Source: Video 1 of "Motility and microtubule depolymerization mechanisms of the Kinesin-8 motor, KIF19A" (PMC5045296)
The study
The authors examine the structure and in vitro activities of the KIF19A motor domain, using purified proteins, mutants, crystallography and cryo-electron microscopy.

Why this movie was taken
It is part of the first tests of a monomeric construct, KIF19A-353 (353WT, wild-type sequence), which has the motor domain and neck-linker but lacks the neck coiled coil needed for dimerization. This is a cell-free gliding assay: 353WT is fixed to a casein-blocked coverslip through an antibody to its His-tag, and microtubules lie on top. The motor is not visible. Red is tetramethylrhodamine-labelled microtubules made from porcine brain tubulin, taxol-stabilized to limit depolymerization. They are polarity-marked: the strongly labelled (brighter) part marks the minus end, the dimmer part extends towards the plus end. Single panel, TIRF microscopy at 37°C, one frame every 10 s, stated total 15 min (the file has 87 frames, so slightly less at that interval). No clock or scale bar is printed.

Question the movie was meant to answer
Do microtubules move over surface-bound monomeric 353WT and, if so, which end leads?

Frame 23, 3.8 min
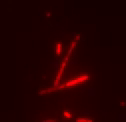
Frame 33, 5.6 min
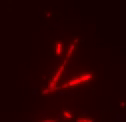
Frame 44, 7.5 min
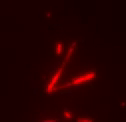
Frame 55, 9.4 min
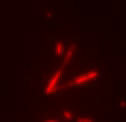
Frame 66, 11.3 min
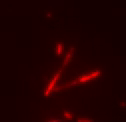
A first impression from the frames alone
The obstructed tip may round the neighbour's plus end rather than cross its lattice. In the frames, the steep filament's minus tip reaches the neighbour's tail at about 3.8 min and then shifts sideways along it toward the neighbour's plus end (clearest 4.7-6.3 min). The neighbour is drawn the other way, and its projecting plus end disappears at the tip at about 6.8-7.5 min. The steep tip extends clearly past the neighbour's line only after that. The simplest alternative to motors ahead catching the front and carrying it over is that the neighbour acted as a low barrier or rail until its own gliding removed it (inference). Weakly pushing monomers may be unable to lift a tip over another microtubule lying close to the glass, whereas filaments in many kinesin gliding assays cross each other. The blurred overlap hides whether one filament lies on top.

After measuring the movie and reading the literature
Gliding microtubule rounds its neighbour instead of crossing
In the one encounter filmed, a microtubule pushed slowly by surface-bound KIF19A motors was not seen to pass over another in its way: its front shifted sideways along that neighbour and moved on only once the neighbour's end had slid clear.

One encounter in one movie supports this report. No dimer, kinesin-1 or two-colour movie exists here, so cause and generality cannot be tested.

Two taxol-stabilized microtubules glide over surface-bound monomeric KIF19A, bright minus ends leading. The steep one meets the dim tail of its neighbour, which glides the other way. Does it cross, or go round?

After drift correction I followed the steep tip in the neighbour's own frame with the neighbour's light subtracted. The tip reaches the neighbour's side at about frames 24-29, some 16-18 px short of its plus end. In 32 of 32 frames up to 55 it stays on the approach side. Between frames 29 and 36 it moves about 8 px along the neighbour while its front dims. From 36 to 56 the gap to the plus end closes at 1.9 px/min, close to the neighbour's own gliding speed. The tip is level with the plus end at frame 56 and beyond the axis from frame 60.

Two tests could have overturned this. First, a hidden crossing: far-side light never exceeds 4.8% of filament brightness in 31 frames, whereas an added crossing of 4 px is seen in 31 of 31 frames even at 10% brightness. Free gliding would have given 5-6 px. A faint overlap of 2 px or less remains possible. Second, a chance swing: the front turned by up to 9.2 degrees in 7 frames in contact, but by at most 1.7 before and 4.9 after.

Several measurements go against the simple reading. The tail kept gliding, 1.66 px/min in contact and 1.84 after, so nothing stalled. The sideways move is one quick swing of a dim, perhaps lifted front, not steady riding on a rail. The very tip had already bent and dimmed before contact. Absolute tip position depends on the estimator by 1-2 px.

So the first reader's observation holds, and rounding is favoured over crossing for this event. Physical contact and detachment are inferred; motor weakness as the cause is untested.

The paper uses the movie only for direction and speed; its gliding figures show histograms and single-filament kymographs. Turning of gliding microtubules by other filaments is known, most closely in an actin nematic on a bilayer, as are alignment of gliding actin and free, sweeping tips. What is left as new is one resolved encounter on a monomeric kinesin-8, a small case of a known kind.

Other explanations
1. Chance swing of a loosely held front that re-bound near the neighbour's plus end. For: the front dimmed before contact (frames ~14-22), the very tip had already turned about 9 degrees in frames 1-13, the tail moved steadily. Against: further back (rows 66-76) no 7-frame turn of 5 degrees or more in 0 of 35 windows outside contact against 6 of 31 in contact; windows overlap, so these are not independent. Probability 0.15.

2. Motors ahead caught the front and carried it over the lattice. Against: far-side test and constant length. Survives only as a short or very faint overlap of about 2 px or less. Probability 0.07.

3. Drift, display or tracking artefact. Against: drift is smooth and corrected, and two tip estimators give the same order. Probability 0.03.

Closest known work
Nearest opened: PMC9894751, microtubules gliding on motors held by a diffusive bilayer, where steric interaction between filaments is enforced and microtubules align, reorient and slow in an actin nematic. Same: a gliding microtubule turned by other filaments. Differs: fluid bilayer, dense actin, no resolved microtubule pair.
PMC11129142 (opened): actin gliding; collisions and topography align filaments. Differs: actin, many filaments.
PMC7749307 (opened): theory of binary-collision alignment.
PMC9719553 (opened): kinesin-1 gliding; a pinned tip makes the body bend and break. Differs: surface defect, not a moving filament.
PMC6510761 (opened): filament height and motor attachment change during gliding; the free tip sweeps the surface. No pair encounter.
PMC8866476 (opened): free tip ahead of the foremost kinesin. PMC11483626 (opened): tracking filaments that cross themselves. PMC6338466 (opened): simulated streaming with excluded volume.
Left as new: one resolved encounter on a monomeric kinesin-8 in which the front went round the neighbour's end. Ten searches found no such report for KIF19A or a kinesin-8, but returned few primary pair-collision studies.

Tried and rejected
Full two-filament fits (a check gave nothing; a check had large residuals and lost the neighbour's plus end) were discarded. From a check only the neighbour's minus end and direction are used.
The raw half-maximum tip gave false lengths of 59-64 px in frames 21-40 by including the neighbour's light, so the apparent tip stall of a check (0.13 px/min) is not relied on.
The subtracted-tip fit missed synthetic half-brightness extensions and the half-maximum missed 35% ones; the far-side test of a check was run to cover this gap.
A check values for frames 18-21 and from 68 are mis-tracked or cut off. A check failed and was rerun.
A dip in length (58 to 55, then 56.7 px) in contact is within error.

